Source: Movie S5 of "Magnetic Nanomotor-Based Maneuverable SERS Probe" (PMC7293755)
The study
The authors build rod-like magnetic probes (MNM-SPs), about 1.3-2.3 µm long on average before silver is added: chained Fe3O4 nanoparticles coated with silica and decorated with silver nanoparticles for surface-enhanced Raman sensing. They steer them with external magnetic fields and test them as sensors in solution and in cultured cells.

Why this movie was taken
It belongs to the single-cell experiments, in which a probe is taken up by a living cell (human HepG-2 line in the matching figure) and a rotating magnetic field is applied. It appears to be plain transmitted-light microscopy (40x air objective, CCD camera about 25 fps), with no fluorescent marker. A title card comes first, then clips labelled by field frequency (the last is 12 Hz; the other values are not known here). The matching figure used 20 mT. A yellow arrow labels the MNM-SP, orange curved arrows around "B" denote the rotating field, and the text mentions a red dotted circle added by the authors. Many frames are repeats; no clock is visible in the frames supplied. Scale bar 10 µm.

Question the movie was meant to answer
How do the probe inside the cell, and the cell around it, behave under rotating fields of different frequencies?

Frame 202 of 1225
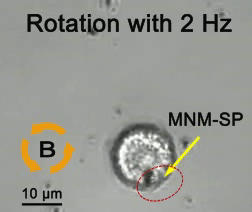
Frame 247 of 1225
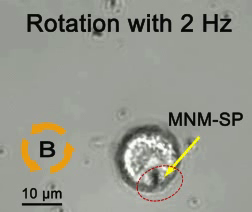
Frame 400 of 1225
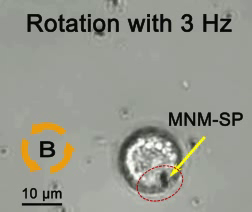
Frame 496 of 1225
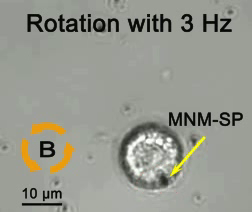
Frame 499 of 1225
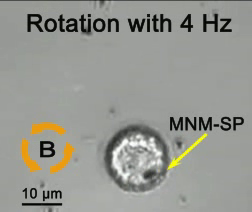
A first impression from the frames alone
The rod shows no step-out up to 12 Hz, which suggests a low-viscosity pocket. Seen: at every labelled frequency from 2 to 12 Hz the rod's apparent angular steps match synchronous turning, and all orientations occur. Established: earlier wires of similar length lying free in fibroblast and HeLa cytoplasm lost step above 0.01-1 rad/s at 14 mT [PMC4728338]; 12 Hz is about 75 rad/s. Inference: the rod probably turns in fluid, either a vacuole-like endosome or lysosome or medium at the cell surface, rather than in cytoskeletal mesh. If it is a vesicle, synchronous turning could be a label-free test of whether a probe is still enclosed or has escaped to the cytosol.

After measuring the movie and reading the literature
Camera aliasing mimics step-out of rotating rods
In all four water clips filmed above 6 Hz the magnetic rod keeps pace with the field, so the slow-down the authors plot in water is very probably a wagon-wheel effect of a 25-frames-per-second camera; inside cells the rods also look locked up to 12 Hz, but the film is too slow to prove it or to show that they sit in a low-viscosity pocket.

The test that would settle the in-cell claim cannot be run: only every third frame is available, so a symmetric rod's rate is known only to within multiples of 4.17 Hz, and no membrane marker was filmed.

A rod in a rotating field turns with it until drag wins, then slips. The first reader saw no slip up to 12 Hz in a cell and inferred a low-viscosity pocket. In the cell, 7 of 7 clips from 2 to 12 Hz show the sampled turning rate of a locked rod at 25 fps, with the right sense; low and high clips give the same frame rate independently. The 1 Hz clip does not, single steps are ragged, and step sizes do not separate locking from a slower alias at 9 or 12 Hz.

The paper says otherwise: step-out at 6 Hz in water, and a maximum at 7 Hz in cells. In water the movie decides against it. In 4 of 4 clips above 6 Hz, 91-96% of steps agree with a locked rod, allowing one dropped or repeated frame, against 0-8% at the published speeds. The published points lie close to 12.5 minus the field frequency, the alias of a symmetric rod at 25 fps (rms 0.16 Hz; best true step-out 0.58 Hz). Counter-evidence is modest: the 12 Hz peak is off by 0.017 cycles per sample, 5.75 Hz fits the 9 Hz clip marginally better, and sidebands remain near 11 and 12 Hz.

In the cell only 2 of 3 clips above 7 Hz reject the plotted speed (11 and 12 Hz, not 9), and aliasing alone does not reproduce Fig. 4d (rms 1.07 Hz). Locking there is likely, not shown.

Even if locked, the rod says only that drag is below about 0.07-0.16 Pa.s for assumed magnetic properties. That is about a hundredfold below wires in cytosol (PMC4728338), which hints at fluid around the rod, but lower published cytoplasmic values overlap the bound. Vesicle, surface medium and thin cytoplasm all remain possible. Rotation in lysosomes is itself known (PMC13337046). The confocal movie shows a probe at the edge of another, fixed cell.

What is left as new is narrow: the published water step-out is very probably a camera artefact. It applies to the few rods in Movie S2. Filming above 100 fps and raising the frequency to true slip would test the rest. Figures S5, S6 and S10 could not be displayed.

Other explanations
A. True step-out near 7-9 Hz in the cell: about 15%. For: slower aliases (4.83, 2.64, 3.67 Hz) give the same peaks; each needs a critical frequency of roughly 7-9 Hz, close to Fig. 4d's maximum (inference from the standard step-out formula). Against: no one value fits all three clips; simulated rods with critical 7 or 8 Hz miss at 11 and 12 Hz; each rate would have to differ from the field by an exact multiple of a camera-set number.
B. Fluid-filled vesicle: about 35%. For: the paper expects endosomal wrapping. Against: no marker; nothing in S5 shows a membrane.
C. Medium at the surface or in an invagination: about 20%. For: rod near the cell outline; in S4 and Fig. 4b the labelled probe also lies at the cell edge, in another, fixed cell.
D. Thin or damaged cytoplasm: about 30%. For: the cells are rounded; some published cytoplasmic viscosities (0.05-0.2 and 0.1-1 Pa.s, quoted) overlap the bound. Viability untested.
(B-D are conditional on locking, with about 15% for other causes such as a stronger torque than assumed.)
E. Tracking noise or drift as the whole effect: about 3%; shuffles and agreement of frame rates speak against it.

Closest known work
PMC7293755 (source, opened): same rods; reports step-out at 6 Hz (water) and 7 Hz (cell). Differs: the water movie contradicts it in 4 of 4 clips above 6 Hz, the cell movie in 2 of 3 above 7 Hz.
PMC4728338 (opened in passages), nearest prior work: wires of 2-6 um in fibroblasts and HeLa at 14 mT, step-out at 0.01-1 rad/s, viscosity 10-100 Pa.s, wires seen by TEM outside membrane compartments. Same principle; other cells, rod shape and location.
PMC13337046 (opened in passages): magnetic nanomotors, mostly in lysosomes by confocal imaging, seen rotating under a rotating field. Same idea of turning inside a vesicle; no step-out test of enclosure in the passages read.
Correction to my first version: I had given the wrong id (PMC13765039, an unrelated engineering paper) for the lysosome study.
PMC9512794 and PMC7720908: abstracts only (phagosome rotation sensors; aliasing in microscopy).
Left as new: the alias reading of this paper's water curve; no correction was found in my searches.

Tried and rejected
Trackers in checks failed (invalid value; lost rod at splices) and were replaced. In-between frames are not available, so full-rate analysis was impossible. A search for slip lines found in-cell residuals of 0.02-0.11 and water residuals of up to 0.21 at 11 Hz and 0.15 at 12 Hz, above shuffle (0.06, 0.07); these sit beside the main peak, as frame-timing errors would also give, so the test does not exclude occasional slip. Step-size quantisation was decisive in water against the published rates but not in the cell at 9 and 12 Hz. Another frame rate for Fig. 4d (27.6 fps, rms 0.51 Hz) is not convincing. The 9 Hz cell clip is rejected as evidence against Fig. 4d.

